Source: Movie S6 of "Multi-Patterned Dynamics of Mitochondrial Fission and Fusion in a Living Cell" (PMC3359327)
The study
The authors film mitochondria across whole living cells (human HeLa cells and mouse embryonic fibroblasts, MEFs), convert the images to black and white, and log each fusion (mitochondria joining) and fission (one dividing) to follow how individual mitochondria change over time. They compare untreated cells with drug-treated cells and with cells lacking mitofusin proteins.

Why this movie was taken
It shows a MEF with the mitofusin gene Mfn1 knocked out, for comparison with wild-type MEFs. Mitochondria were labelled with the dye MitoTracker CMX-ROS and imaged live at 37°C and 5% CO2 on a two-photon laser scanning microscope. It is a single panel at one focal plane; the frames appear thresholded, with mitochondria white on black. According to the caption, red or green arrowheads mark an impending fusion or fission event. The methods give 15-20 s per imaging cycle for the study; no clock is visible in the frames supplied, and many movie frames are repeats. Scale bar 5 µm.

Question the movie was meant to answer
How do mitochondria behave over time in a cell without Mfn1, in terms of fusion, fission, size and persistence?

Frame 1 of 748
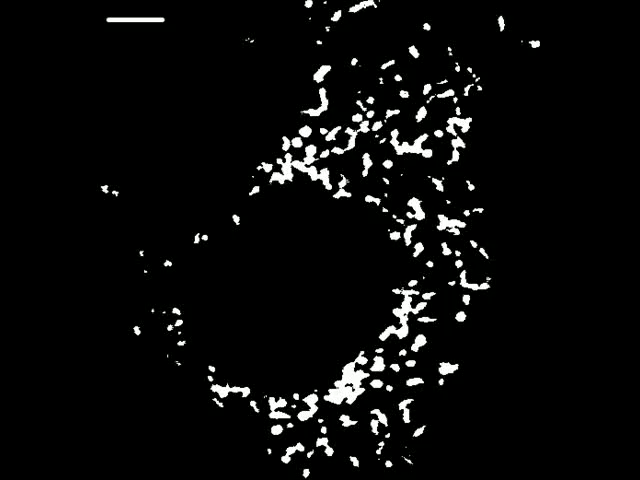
This fibroblast's mitochondria normally form a population that constantly joins and divides. Mitofusins Mfn1 and Mfn2 tether neighbouring outer membranes and drive their fusion, OPA1 then merges the inner membranes, and the GTPase Drp1 constricts mitochondria to divide them. In wild-type MEFs the balance typically favours long tubules, and fusion lets mitochondria share matrix contents and mtDNA. Here Mfn1 is gone, leaving Mfn2 as the only mitofusin, so the experiment asks how much fusion survives, whether fission falls to match it, and how long an individual mitochondrion keeps its identity.

At the start the population is already fragmented, as expected when division outpaces weakened fusion. Most mitochondria are separate spheres or short rods of roughly 0.5 to 2 µm, and only a few bent or branched ones reach about 3 to 4 µm. They crowd around a large unstained region, almost certainly the nucleus, and are sparse along one flank, where the cytoplasm is probably thin or out of focus. MitoTracker CMX-ROS accumulates according to membrane potential, so these fragments are probably still polarised. The larger perinuclear masses may be residual fused mitochondria or merely touching neighbours, which thresholding cannot separate. One frame cannot give rates of fusion or fission.

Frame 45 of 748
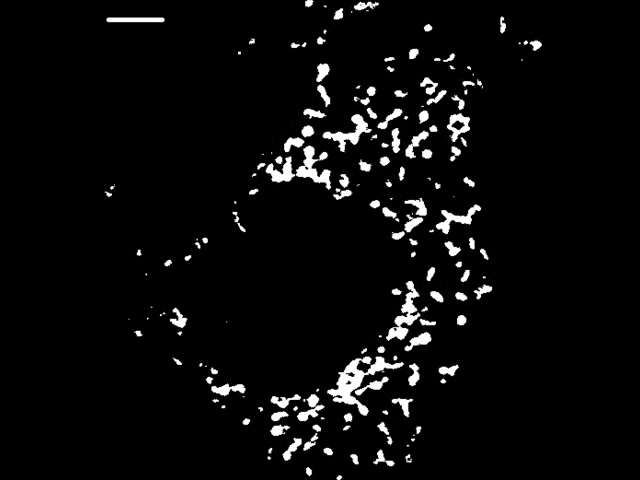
The Mfn1-null cell still remodels its mitochondria, with apparent joining and splitting together leaving the population largely fragmented. The bent tubule beyond the nuclear border becomes two rods, and a U-shaped mitochondrion farther out holds its shape at first, then breaks into separate pieces. Both look like fission, probably by Drp1 constriction. The connected mass against the nucleus also opens into two. In the other direction, a branched mitochondrion well above the nucleus gives up its upper arm, takes in a neighbouring rod and ends about 4 µm long, no longer than it began: a change of partner rather than net growth. One of two small spheres flagged by an arrowhead becomes continuous with the perinuclear cluster, while the other stays apart.

If these joins are real, Mfn2 is probably supporting residual fusion. Outlines alone cannot separate fusion from contact or overlap, or fission from a thin bridge leaving focus, and no matrix mixing is measured. Several isolated spheres keep their size and shift only slightly, so remodelling is uneven. Repeated frames mean this spans only three imaging cycles, about 45-60 s.

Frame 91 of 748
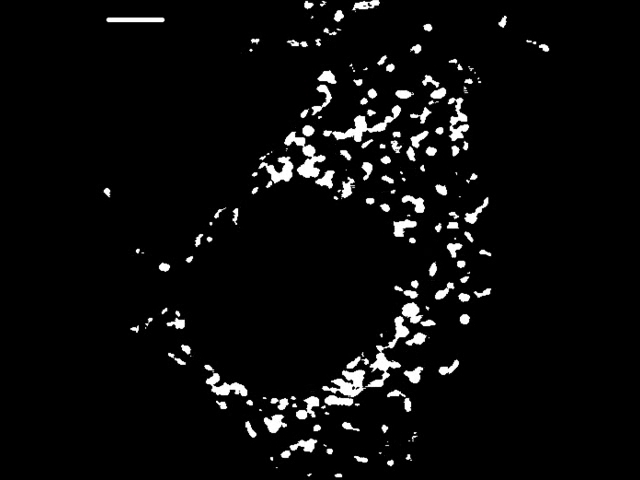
The Mfn1-null cell joins mitochondria both briefly and more lastingly, while division keeps most of the population in pieces. At the outer edge of the perinuclear crowd, three separate mitochondria line up into one S-shaped tubule, then come apart near the original junctions by the next distinct image. The arrowhead on the tubule just before it splits fits an impending fission. This resembles the "kiss-and-run" fusion described in other cells, in which contents can be exchanged before rapid separation, but end-to-end contact without membrane merger would look the same.

Nearer the nucleus, the branched body joins a neighbouring rod into a mitochondrion about 6 to 7 µm long and stays joined, making residual, probably Mfn2-dependent, fusion more plausible. Meanwhile the branched tubule on the outer flank breaks into shorter pieces, and a ring-shaped mitochondrion opens into an irregular chain, by fission or by part of it leaving focus. Several isolated spheres persist unchanged, so remodelling remains uneven.

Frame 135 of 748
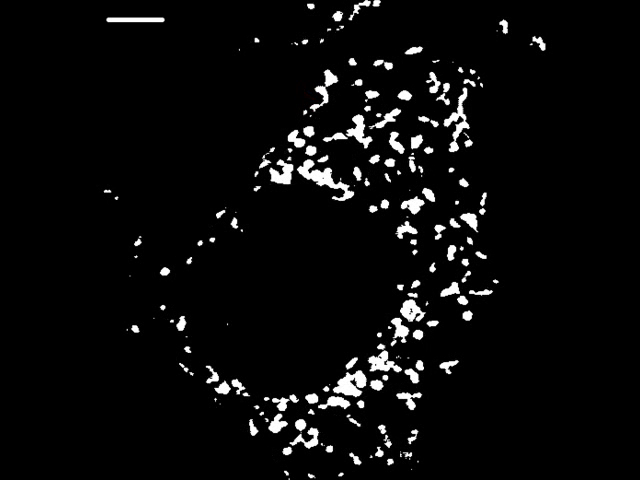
The Mfn1-null cell soon undoes one of its longest joins. The branched mitochondrion near the nucleus, 6 to 7 µm long, stays connected for a few imaging cycles, roughly 30-60 s in all, and then loses a rod from one side in one image and from the other side in the next. This is probably Drp1-driven fission, although a thin bridge leaving focus would look the same.

The S-shaped tubule at the edge of the crowd re-forms from its pieces, then loses its foot and its upper end in the next image. The arrowhead now points at the gap between foot and curved part, and by the end most of the tubule, about 4 µm, is continuous again, so it anticipated a fusion rather than a division. Repeated joining of the same neighbours fits brief, probably Mfn2-supported fusion, but equally fits mitochondria held side by side without merging.

Against the nucleus, separate masses link into a chain about 5 µm long that holds in all three new images, and a hook-shaped neighbour joins its end in the last, so joining continues. Several spheres beside it stay round and distinct, keeping their identity while neighbours remodel.

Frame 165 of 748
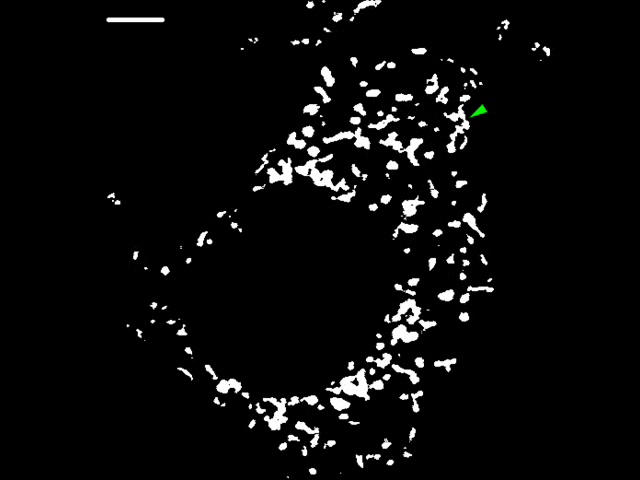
The Mfn1-null cell keeps swapping mitochondrial partners, so a join in one place is offset by a separation in another. Near the nucleus, the rod and central body that had just parted reconnect; by the next distinct image the rod is still attached, but the body's upper lobe has pinched off as a sphere. If these are true fusion and fission, mitochondrial identity is being reshuffled rather than simply restored. Farther out, a curved rod, a squarish body and a short rod below it link into a branched mitochondrion about 4 µm long that lasts into the next image, although its bridge is thin. Residual Mfn2 activity probably supports such joins.

Separation also continues: the hook detaches from the chain against the nucleus, and the S-shaped tubule at the edge of the crowd falls into an upper piece, a curved rod and a foot. On the outer flank, a tall branched tubule loses its lower part, then regains it and stands about 4.5 µm long with narrow waists; the new arrowhead marks one of these, probably anticipating fission not yet seen. Several spheres beside the nucleus remain distinct. Only two new images appear, about 30-40 s, and contact or focus changes could still mimic these events.

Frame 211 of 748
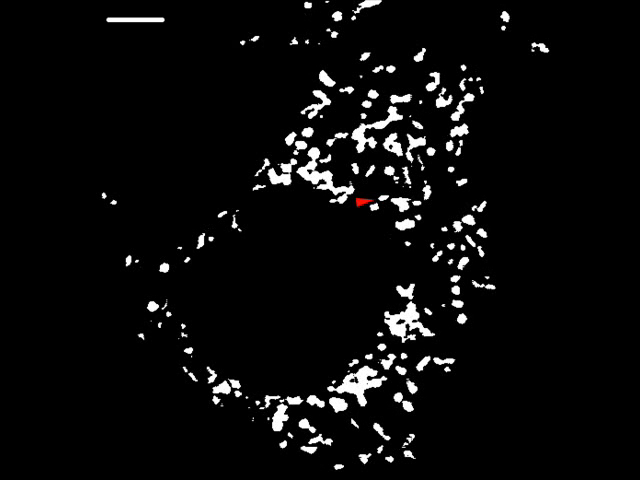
The Mfn1-null cell keeps exchanging mitochondrial partners, and a few joins now last through several images. Above the nucleus, a rod gains a neighbouring sphere, then links to the central body described earlier, while that body loses its original side rod. If these are true fusions and fission, contents pass to new partners with little net lengthening, to about 5 µm. Beside the nucleus, two small mitochondria become one V-shaped body and a ring-shaped cluster joins the mass below it; both joins persist for about three images, probably under a minute. At the edge of the crowd, the curved rod and foot of the former S-shaped tubule rejoin and also stay together, now forked. This is compatible with residual Mfn2-supported fusion, though crowding or tight contact could look the same.

Elsewhere separation prevails. The tall tubule on the outer flank breaks into several pieces just after it was flagged, as an impending fission should; its lower pieces briefly form a loop, then part again. A club-shaped mitochondrion nearby also divides into short pieces, probably through Drp1 constriction. The new arrowhead marks two long-lived spheres at the nuclear border, still separate, so it probably anticipates a fusion not yet seen.

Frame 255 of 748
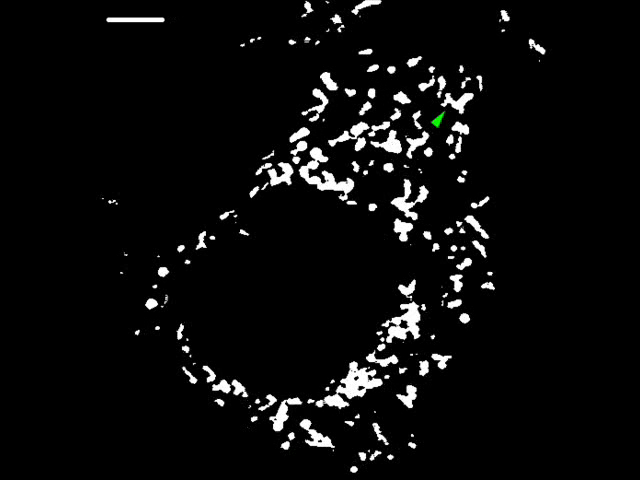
The Mfn1-null cell brings the two flagged spheres at the nuclear border together, but fusion is not established. They meet as a dumbbell for one image, which is then replaced by a single sphere. That sphere covers only about 0.34 µm², the area of one partner, whereas the dumbbell covered 0.71 µm²; a true merger should be visibly larger, so the other sphere more probably left the focal plane after brief contact.

Elsewhere, joining again ends in separation. The rod and central body link with the ring-shaped mitochondrion into a larger branched network. It splits in the next image, one part taking back the old side rod to make a chain about 7 µm long, and that chain breaks into shorter pieces one cycle later, as Drp1-driven fission would do. Farther out, a U-shaped mitochondrion parts near its base and one arm joins the neighbouring rod, another partner exchange. The new arrowhead sits at a narrow neck there, perhaps flagging fission.

Some joins do last: the V-shaped body remains whole, longer than I first gave it, and two rods beside the nucleus newly converge on the mass below. Isolated spheres on the sparse flank remain little changed.

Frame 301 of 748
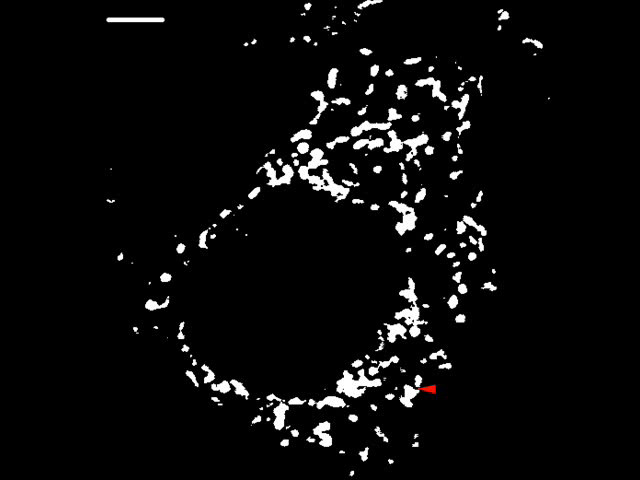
The Mfn1-null cell draws one mitochondrion into a thin tubule that soon breaks up. The forked mitochondrion above the nucleus loses its arms: one separates as a rod, while a slender strand appears where the other stood, next to an extension from the branched mitochondrion farther out. By the next distinct image the strand is a row of small pieces, some still there at the end. Drp1 could have cut it at several sites, though a thin tubule weaving through the focal plane would also look beaded. The fork's base then joins the mass below.

The neck flagged earlier parts, supporting my fission reading. Nearby, the chain above the nucleus re-forms to about 7 µm, loses its outer end in the next image, then regains a rod at that end while shedding its inner rod, leaving a piece of about 3.5 µm. The break thus moves from one junction to the other, so the middle section changes partners, if these are real joins. The central body also links to the branched mitochondrion. On the sparse flank, an isolated sphere touches or joins a thin neighbour, so it is not fusion-incompetent if that contact is real. The new arrowhead marks a squat mitochondrion beneath a small sphere, its outcome still open.

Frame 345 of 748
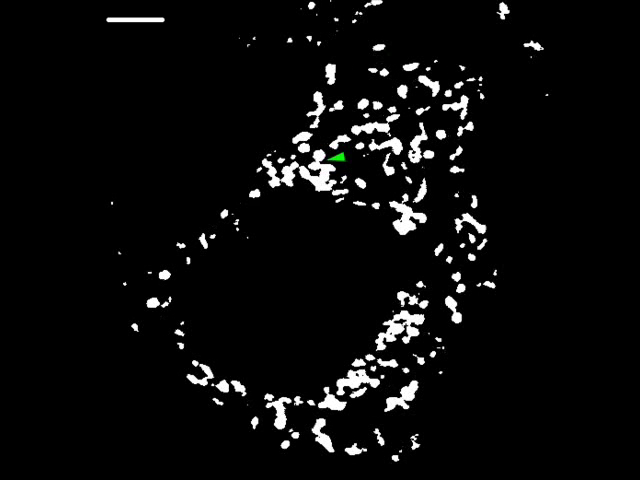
The Mfn1-null cell lets several joins outlast their neighbours, but division keeps trimming the products back to short pieces. The squat mitochondrion flagged earlier apparently merges with the small sphere above it, then gains a side arm to become a branched body nearly 4 µm long, so that arrowhead probably anticipated fusion, presumably through Mfn2.

Above the nucleus, the chain just re-formed stays joined throughout at about 3.5 to 4.5 µm. Below it, two short mitochondria link with the central body, then the far end comes free. The central body also separates from the branched mitochondrion, and a bent tubule farther out sheds its tip as a sphere, as Drp1 constriction would do. Against the nucleus, two neighbouring masses run together over nearly 7 µm in the last image, though crowding could bridge them.

On the sparse flank, the isolated sphere separates again from its thin neighbour, weakening my case that it fused. Two long-separate spheres on the outer side of the nucleus now meet as a dumbbell, perhaps only touching. The new arrowhead marks a sphere on a narrow neck, possibly an impending fission.

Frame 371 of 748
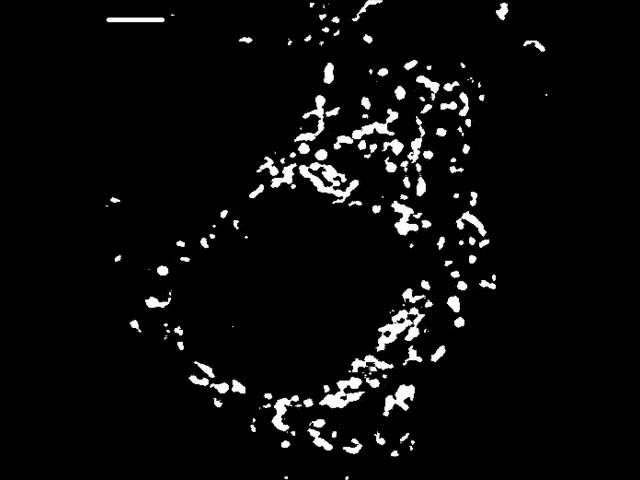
The Mfn1-null cell divides off one mitochondrion and keeps extending others by partner exchange, so the population stays dynamic but short. The sphere flagged on its narrow neck separates from the mass beside the nucleus and stays round and apart in both new images, supporting the fission reading and probable Drp1 constriction. The remaining mass opens into a looped network, then lengthens along the nucleus and reaches a neighbouring rod. That suggests continued, probably Mfn2-supported joining, though overlapping strands would look similar.

Above the nucleus, the chain picks up a bent rod and reaches about 5 µm, but their junction has narrowed or parted by the end. A branched mitochondrion nearby gains a side arm, then links at its base to the rod below. Meanwhile the central body sheds pieces and a dumbbell on the outer side splits into two spheres.

On the sparse flank, the isolated sphere reconnects with its thin neighbour in both images, so my earlier doubt about fusion there should be softened, although tethering without merger remains possible.

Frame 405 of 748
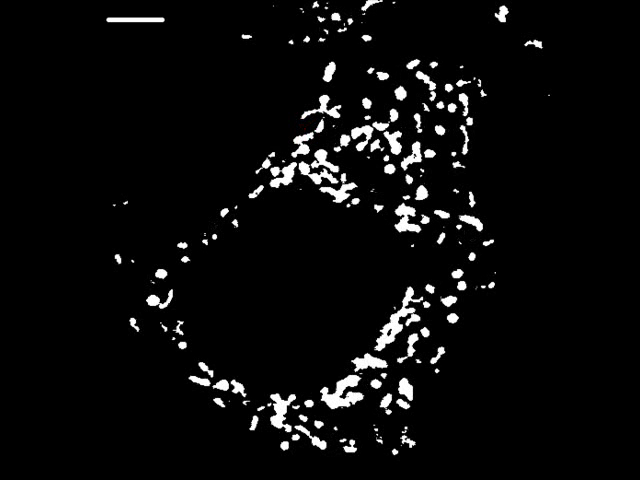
The Mfn1-null cell now breaks up several of its larger mitochondria while rebuilding others, so long forms still rarely last. The branched mitochondrion above the nucleus is already parted at its stem in the first new image, probably by Drp1, and the arrowhead points at that fresh gap, so it anticipates rejoining rather than division. In the next distinct image only a pinpoint lies in the gap, so fusion there is not established. Instead the detached side arm rejoins the head, while the lower piece sheds its top and stays joined to one of the spheres below.

Next to the nucleus, the looped network opens into pieces, while a long-distinct sphere links to one fragment. Two neighbouring mitochondria farther out meet through a pinpoint bridge, then part within one imaging cycle, which fits touching or kiss-and-run better than lasting fusion. The chain and the squat branched mitochondrion also come apart, whereas masses at the opposite nuclear border coalesce to about 6 µm, perhaps through Mfn2 or only by crowding.

On the sparse flank, the sphere stays joined to its thin neighbour in both images, although the neck narrows in the second, so stable tethering or fusion becomes more plausible than brief contact. Only two new images appear.

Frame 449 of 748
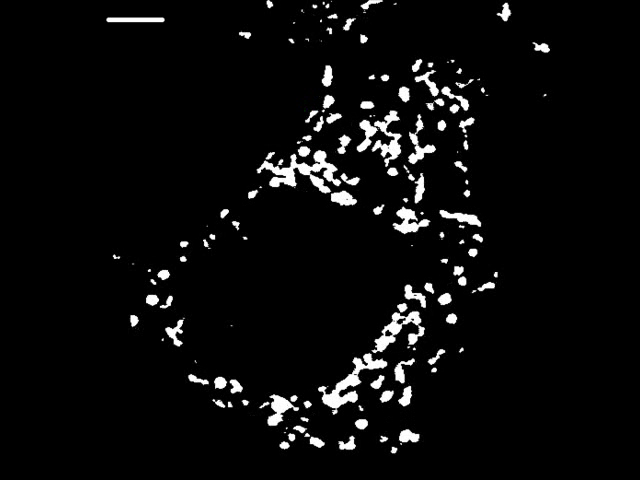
The Mfn1-null cell makes one clear end-to-end join while cutting up a branched mitochondrion nearby, so both processes still run but the population stays mostly short. Beyond the nuclear border, two rods converge tip to tip, then become a continuous tubule nearly 4 µm long that persists into the next distinct image. That orderly approach fits residual Mfn2-supported fusion, though two images cannot establish a lasting merger. Against the nucleus, neighbouring masses run together into one outline 7 to 8 µm across in the last two images; in this crowd, overlap or tight packing is as likely as fusion.

Above the nucleus, the forked mitochondrion loosens at its arms, then reconnects as an elongated body with a narrow arrowheaded neck. By the next image its arm, head and base lie apart, as Drp1 constriction would leave them. Farther out, a rounded mitochondrion stretches into a rod, while a slender tubule at the cell's outer side breaks into beads, unless parts left focus.

On the sparse flank, the sphere stays joined to its thin neighbour for two more images and then parts, so even this sustained contact is reversible. Small fragments beside them gather into a branched body.

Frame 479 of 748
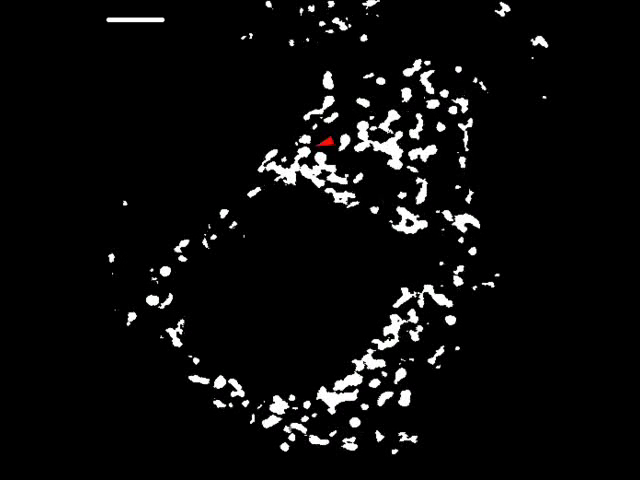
The Mfn1-null cell again pairs new joins with separations, so most mitochondria stay short. Farther out above the nucleus, a vertical branched mitochondrion divides, as Drp1 constriction would do, into thin upper parts and a stout lower rod about 2.5 µm long that persists through both new images. Nearer the edge of the crowd, a small mitochondrion becomes continuous with a nearby fragment through a narrow tail, also in both images, consistent with residual Mfn2-supported fusion. The central branched body first loosens into pieces, then several link again, an exchange that crowding could mimic. Against the nucleus, the connected outline reaches about 9 µm and then begins to shed pieces; thresholding cannot show whether this is one fused mitochondrion or several packed together.

The end-to-end tubule beyond the nuclear border gains a side branch, then separates into a small piece and a larger curved one, so that merger was short-lived; Drp1 probably cut it.

The slender outer tubule I described as beading is partly continuous again, making a focus change more likely than permanent fission there. The new arrowhead marks a gap between two small mitochondria, probably anticipating fusion, but they remain apart.

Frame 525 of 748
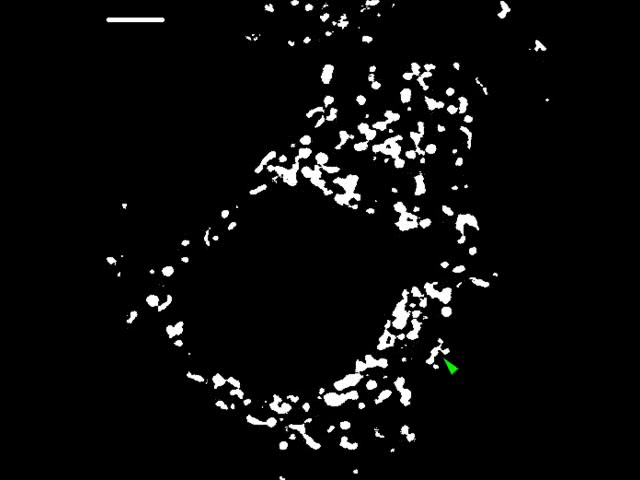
The Mfn1-null cell brings the two mitochondria flagged for apparent fusion together only briefly. They meet across the gap in the first new image, stay joined in the second while coming away from the perinuclear crowd, and lie slightly apart in the third, within about a minute. That fits kiss-and-run fusion or simple contact better than stable merger.

A more sustained join forms at the nuclear border, where a ring-shaped mitochondrion and the rod above it first touch, then consolidate into a mass about 3 µm across, probably with Mfn2's help. Below the nucleus, two short rods become a tubule of similar length.

Division offsets these gains. The central branched body separates into spheres and short pieces, and another ring-shaped mitochondrion loses a sphere from its side, as Drp1 constriction would do. The narrow-tailed join above the nucleus also parts, so it was short-lived.

On the sparse flank, the sphere begins apart from its thin neighbour, then meets it and stays in contact through the last image, where the bridge is thin. Reunion of the same pair supports repeated tethering. The new arrowhead marks a thin-necked branched mitochondrion, probably anticipating fission, but its outcome is still open.

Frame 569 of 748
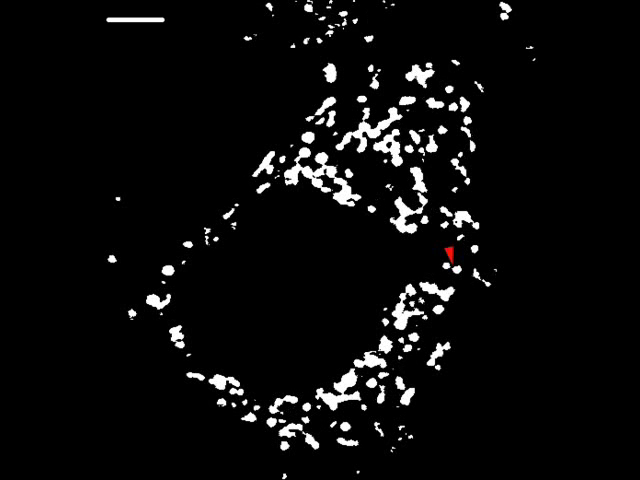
The Mfn1-null cell divides the mitochondrion flagged for fission, then appears to rebuild it. The thin-necked branched body is in separate pieces in the next distinct image, as Drp1 constriction could leave it, but most are continuous again by the following one. Such quick reversal could be fission followed by Mfn2-supported fusion, although thin bridges moving in and out of focus now seem a strong alternative.

Above the nucleus, spheres and rods link into a branched chain about 5.5 and then 6.5 µm long that is still present in the last image, so fairly long forms can arise without Mfn1. Division or detachment offsets this: the mass along the opposite nuclear border loosens into smaller pieces, and the tubules below the nucleus separate, so the join I described there was short-lived.

On the sparse flank, the sphere remains joined to its thin neighbour in all three new images, making a lasting tether or fusion there more likely than passing contact. The new arrowhead marks two small spheres that have drawn closer, probably anticipating fusion, but they remain apart.

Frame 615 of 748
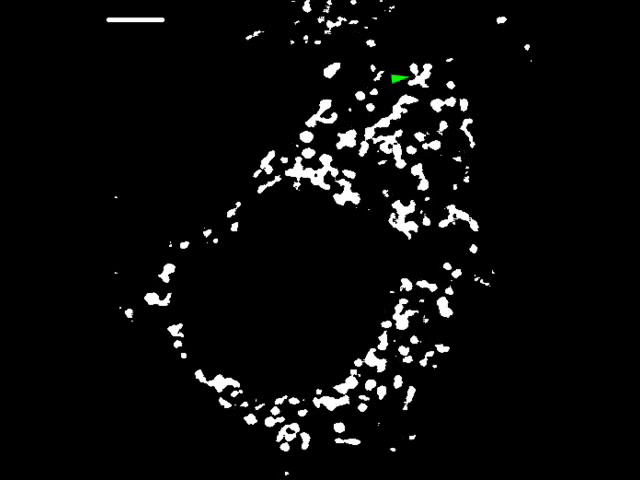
The Mfn1-null cell joins the two flagged spheres, then separates them again. They form a dumbbell that lasts two distinct images, probably 30-40 s, and lie apart in the third. The apparent join was therefore as anticipated. The reversal suits brief, probably Mfn2-supported fusion followed by fission, but two spheres that kept their shapes while tethered would look the same.

Above the nucleus, the 6 µm chain breaks up, and its parts take different fates. One side compacts into a squarish body, while the outer arm links with the rod beyond it into a new tubule of similar length, which in the last image also meets the central body to span about 7 µm. Long forms therefore recur through partner exchange, without the original mitochondrion persisting. Farther out, neighbouring pieces join into a curved tubule that holds in all the new images.

On the sparse flank, the sphere stays joined to its thin neighbour throughout, so transient contact no longer explains it. A second sphere gains a small partner. The new arrowhead marks a narrow part of a branched mitochondrion, probably anticipating fission.

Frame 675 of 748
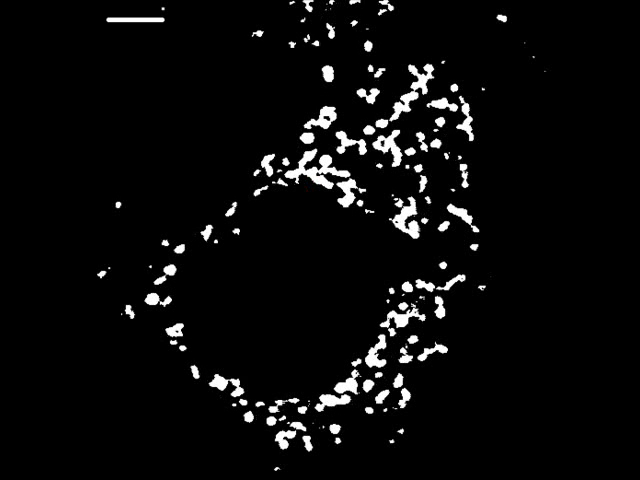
The Mfn1-null cell keeps passing pieces between neighbours, so long mitochondria break up even as new joins form. The branched mitochondrion flagged for fission drops one arm at the marked neck in the first new image; the arm stays apart for three images and reattaches in the last, when the body also joins the tubule below into one about 6 µm long. Above the nucleus, the earlier 6 µm tubule had first shed its lower end, partly as round pieces. Its lowest rod joins the squarish body and remains linked as the bridge thins, probably residual Mfn2-supported fusion. The new arrowhead marks a small gap within the nearby perinuclear cluster; by the final image the gap is bridged, fitting anticipated fusion, though contact would look the same.

Some separations hold. The curved tubule farther out loses its side arm in the first new image and remains a straighter rod, while a chain on the opposite nuclear border parts into pieces; Drp1 constriction probably explains both. Below the curved tubule, small mitochondria link into a slender tubule nearly 6 µm long that breaks again in the next image. On the sparse flank, both spheres stay joined to their small partners until the bridges thin to a pinpoint in the last image, among the longest joins here.

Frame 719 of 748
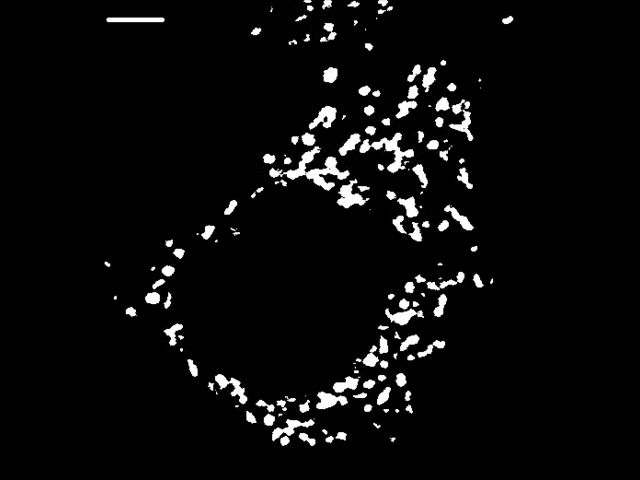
The Mfn1-null cell again carries one mitochondrion through a full cycle of separation, joining and division. Above the nucleus, an H-shaped mitochondrion parts into two bodies, which meet as an arch in the next distinct image and then lie apart as a rod and a smaller piece. The arrowhead on the arch therefore anticipated fission, probably by Drp1. The smaller piece ends touching the central branched body, perhaps changing partner. The arch lasted only one imaging cycle, so kiss-and-run fusion or simple contact remains likely.

A longer-lived join forms farther out, where a sphere and short rod become one rod about 2 µm long that persists through all three new images, consistent with Mfn2-supported fusion. Elsewhere breakup prevails: the mass at the nuclear border opens into a loop and then separates, and the 6 µm outer chain falls into short pieces. In the perinuclear cluster, the bridge I called anticipated fusion is open in the second new image and closed again in the third, where the outline spans about 7 µm, so it behaves like an intermittent contact.

On the sparse flank, both spheres part from their small partners and stay apart, ending the longest join followed there.

